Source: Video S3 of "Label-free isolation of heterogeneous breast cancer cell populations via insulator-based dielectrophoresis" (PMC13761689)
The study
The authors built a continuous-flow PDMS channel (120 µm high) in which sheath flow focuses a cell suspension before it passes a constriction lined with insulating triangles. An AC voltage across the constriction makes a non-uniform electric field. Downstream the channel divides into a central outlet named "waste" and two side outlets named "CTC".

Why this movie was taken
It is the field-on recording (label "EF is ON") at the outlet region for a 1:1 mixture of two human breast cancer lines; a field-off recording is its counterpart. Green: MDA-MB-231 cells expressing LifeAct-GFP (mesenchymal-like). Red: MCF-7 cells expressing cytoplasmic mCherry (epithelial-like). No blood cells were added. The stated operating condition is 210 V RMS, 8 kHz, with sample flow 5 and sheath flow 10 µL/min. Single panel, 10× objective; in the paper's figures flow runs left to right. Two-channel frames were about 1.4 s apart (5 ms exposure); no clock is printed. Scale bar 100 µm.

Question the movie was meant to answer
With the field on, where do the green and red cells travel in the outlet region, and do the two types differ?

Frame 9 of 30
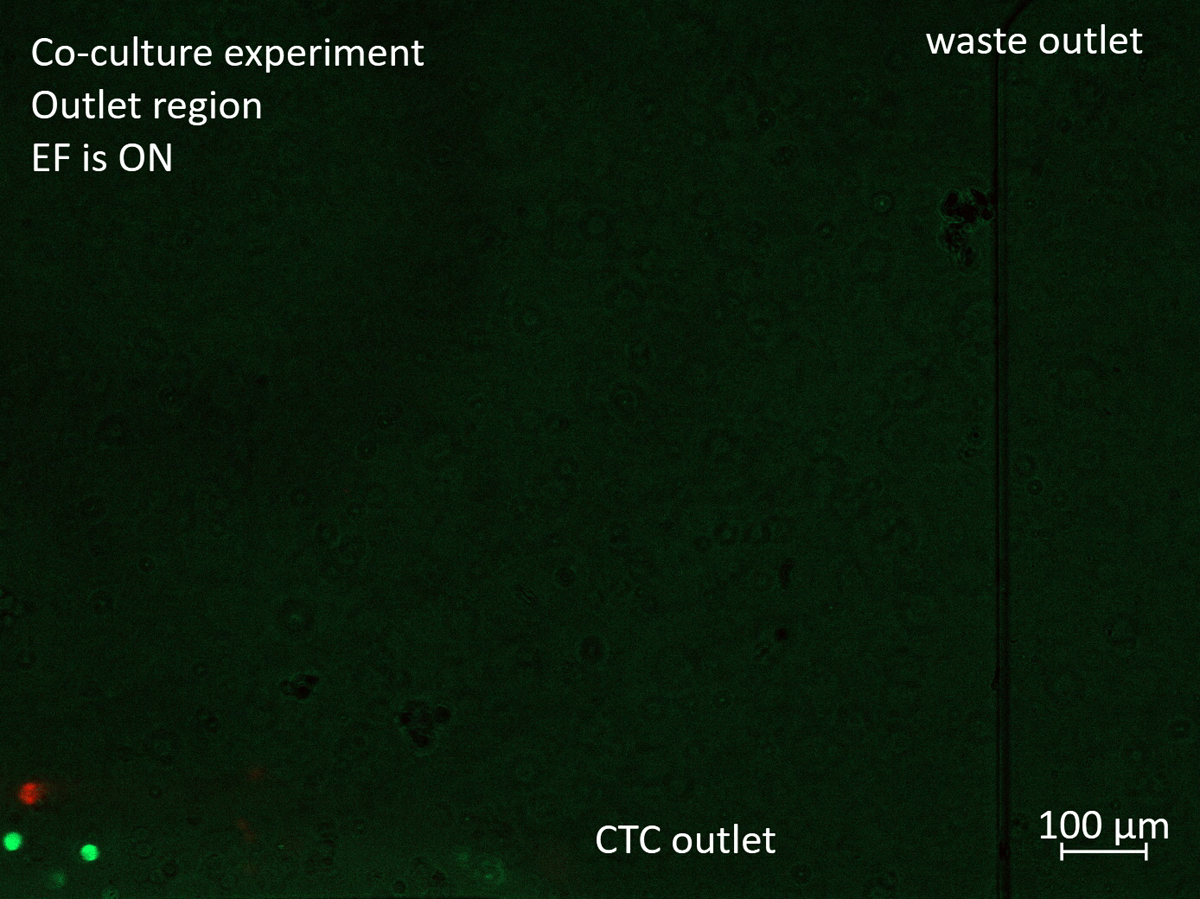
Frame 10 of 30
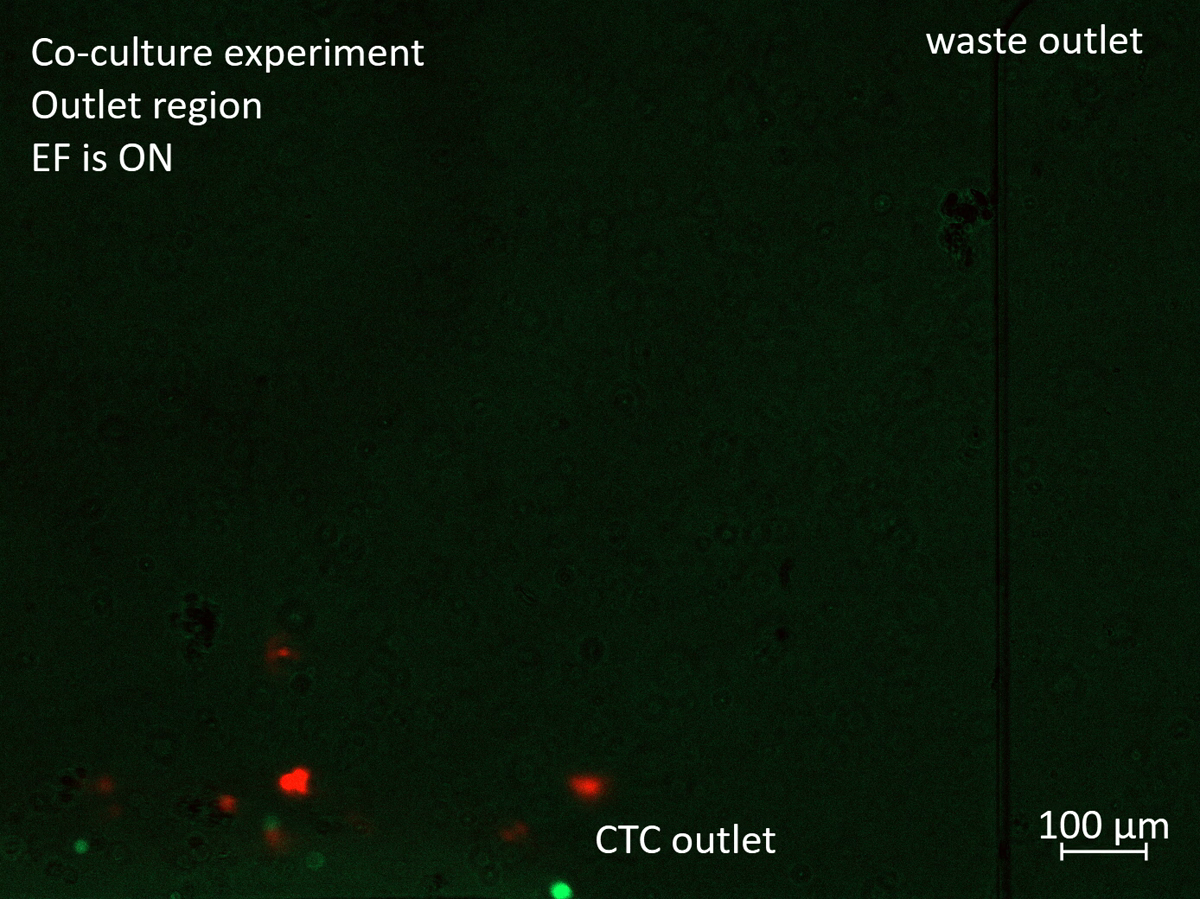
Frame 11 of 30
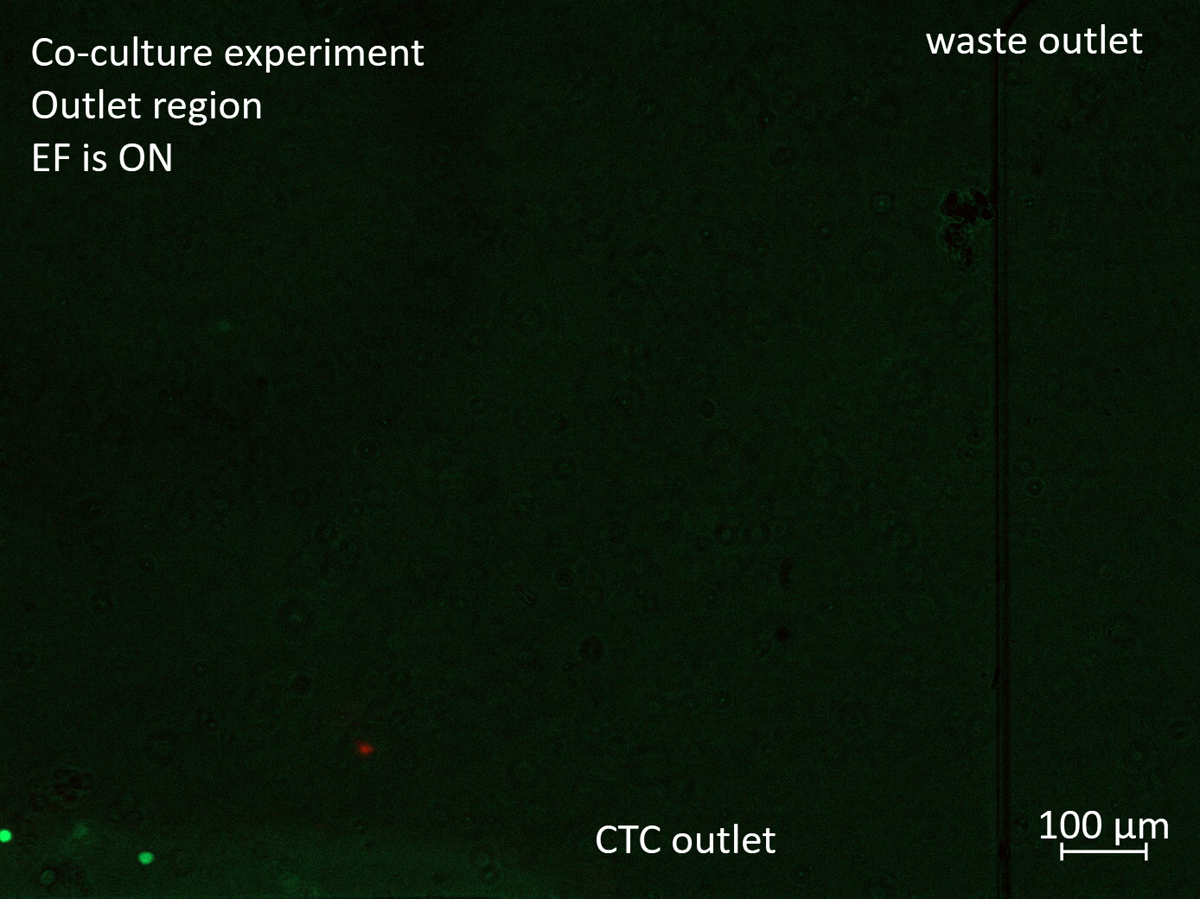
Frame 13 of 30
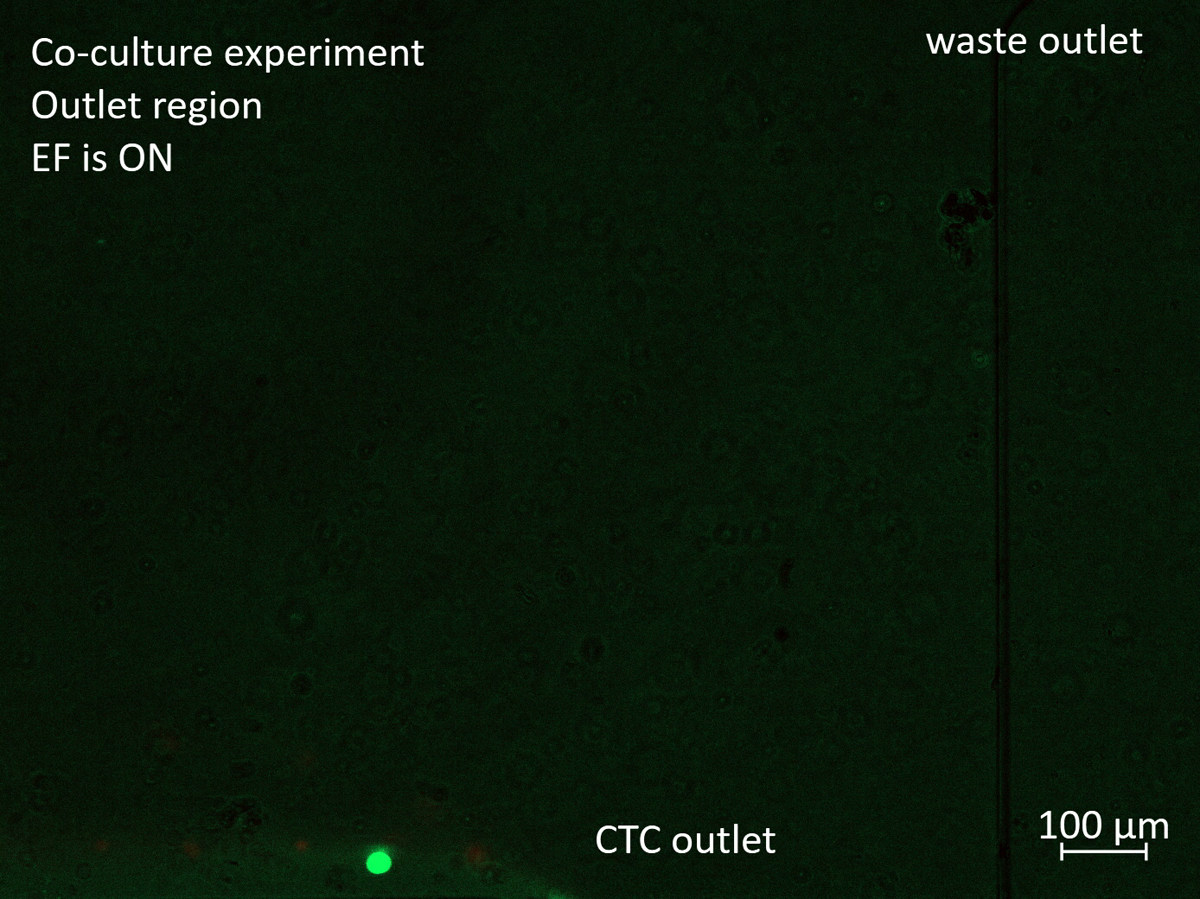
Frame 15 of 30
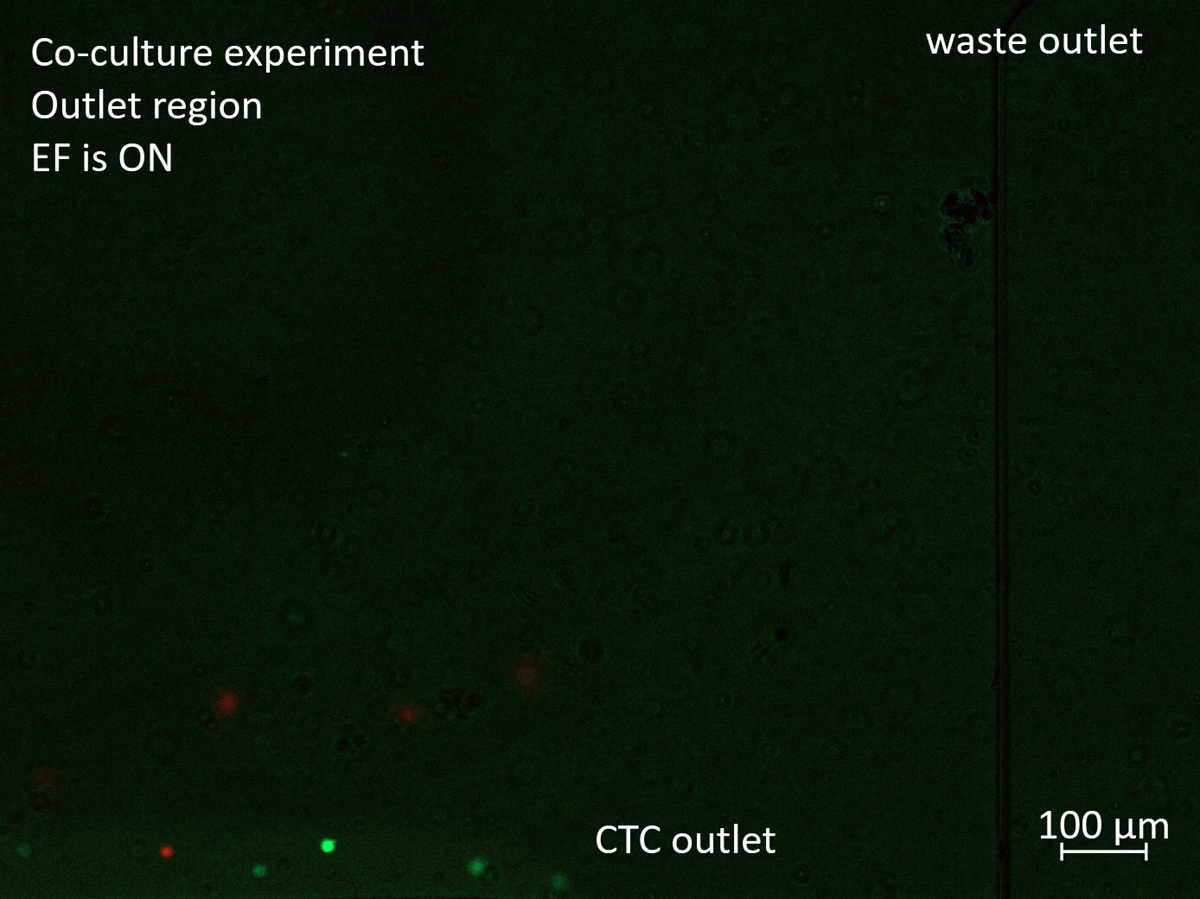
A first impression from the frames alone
A diffuse LifeAct-channel glow follows the outer lane and brightens when few cells pass. Seen: a faint band along the outermost stream brightens to about 1.5 times its usual level in frames 12–13, bends with the flow into the CTC outlet, and is absent with the field off. Few bright cells are in view then, so it does not simply follow the number of sharp cells. Inference: free protein is far too small to be deflected appreciably by this field. If the glow is soluble GFP, it was therefore released after cells had reached the outer lane, or where they contact the insulators or wall, which would place the damage near the constriction. Out-of-focus cells or scattered light from bright cells outside the view remain possible.

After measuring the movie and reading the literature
Sorted cancer cells may leak protein, field on
When the sorting field is on, a diffuse green glow runs beside the deflected cancer cells into the collection outlet, most likely fluorescent protein leaking from some of the cells, although no test of free protein or of membrane damage was made.

No direct test of free protein or membrane damage (z-stack, dye, effluent assay, voltage ramp) can be run on these movies, so leakage is an inference. What is seen follows.

With the field on, a faint green sheet lies against the outer wall where deflected cancer cells run, and turns with the flow into the CTC outlet. It is present in 30 of 30 frames, about 8 grey levels above field-off, and in 0 of 30 registered field-off frames. Frame 12 adds a filament several hundred micrometres long, off the wall and locally about twice the usual glow; in frame 13 a glow extends from one bright cell. Streaks were judged by eye in 5 of the 12 frames displayed. Lane-wide, frame 13 is the brightest (1.28x) but frame 12 is ordinary (1.03x), and glow is unrelated to visible green cells (rho -0.12, p 0.53), so 'brightens when few cells pass' fails. A weaker red band sits further in, as red cells do.

Could it be defocused or scattered light? The field-off cell stream, full of green cells, shows at most about 0.7 levels of excess, and a filament is not a blob. In the other field-on co-culture movie, the strip beside the wall exceeds one level in 5 of 30 frames, against 0 of 30 field off, though the field-off strip holds no cells. One bright MDA-MB-231 cell trails a curved green tail. That is a single unambiguous case; most bright cells show no tail, and no red excess was found in that strip.

The best explanation is that some deflected cells release soluble LifeAct-GFP near the constriction and laminar flow keeps it in the outer lane (about 80%). Poration is plausible: the authors' model gives 2 to 4.6e5 V/m, which I estimate as over 1.5 V across a 14 µm cell. Shear or lysis would look the same. Field-driven bulk flow carrying pre-existing GFP is unlikely but not closed.

The paper shows extracellular mCherry along this wall at 350 V, and reports no apparent deterioration at 210 V. If this movie was at 210 V, which is stated but not printed on it, it qualifies that statement. Membrane damage by positive DEP is known. What remains new is modest: diffuse GFP at the stated operating point, entering the product outlet. The PBMC movies S7/S8 could not test it, S5/S6 were not opened, and the main outlet figure was not available.

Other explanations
1. Out-of-focus cells: ~11%. For: 120 µm channel, and no z-stack. Against: near-continuous band in 30/30 frames, filament hundreds of µm long, curved tail in S1, little diffuse excess in the field-off cell stream. Defocused cells should be ~40 µm blobs (my estimate).
2. Scattered light from bright cells in or beyond view: ~4%. Against: no correlation with visible cells; off-wall filament; different red and green profiles.
3. Soluble GFP already in the sample, moved by field-driven bulk flow: ~4%. For: AC electroosmosis below 10 kHz at insulating constrictions is described (abstract PMC8581963). Against: the paper reports PBMCs staying largely central; does not explain a tail on a cell. Not closed by the field-off control, since ON-OFF subtraction cancels pre-existing central glow.
4. GFP or cells stuck at the wall: ~1%. Against: filaments change between frames; absent in S4 (recording order unknown).
5. Display or illumination artefact: <1%.
Cause within the leak reading (electroporation, lysis, shear at the tips, osmotic fragility) and site (tip or later along the wall) are not separable here.

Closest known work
PMC13761689 (source, opened) is nearest: same device, extracellular mCherry along the wall, but at 350 V and in the DEP region; at 210 V it reports no apparent deterioration. Left as new: a diffuse, mainly GFP band in a movie whose stated condition is 210 V, in the stream entering the product outlet.
PMC6700080 (opened, passages): AC dielectrophoresis with AC electroporation of HEK cells; says positive DEP, by drawing cells to high field, can cause unwanted lysis. Same mechanism; differs: electrode-based nDEP, plasmid delivery, no leak imaging in a sorter.
PMC7570478 (opened, passages): iDEP review; mammalian cells stay viable at 2.8e4 V/m, several-fold to tenfold below the field modelled here.
PMC8581963 (abstract only): AC electroosmosis at constrictions (rival 3). PMC9287561 (abstract only): MDA-MB-231 DEP separation designed to keep viability.

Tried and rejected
Inverse relation of glow and cell number: not supported with the clean count. An earlier count gave rho=-0.19, p=0.31, and -0.41, p=0.03 against the previous frame, but it was contaminated by overlay text and debris and discarded. ON-OFF subtraction as a test for pre-existing GFP in the field-off central stream: uninformative, as it would cancel. ON-OFF subtraction in S1/S2: dominated by wall misregistration (10-12 px), replaced by within-movie fluctuation, which is itself imperfect because S2's strip has no cells. Streak along the tips in S1: not used, fast cells motion-blur there. S7/S8: not comparable. Counting non-fluorescent 'ghost' cells: colourless cells also occur field off, so not used.

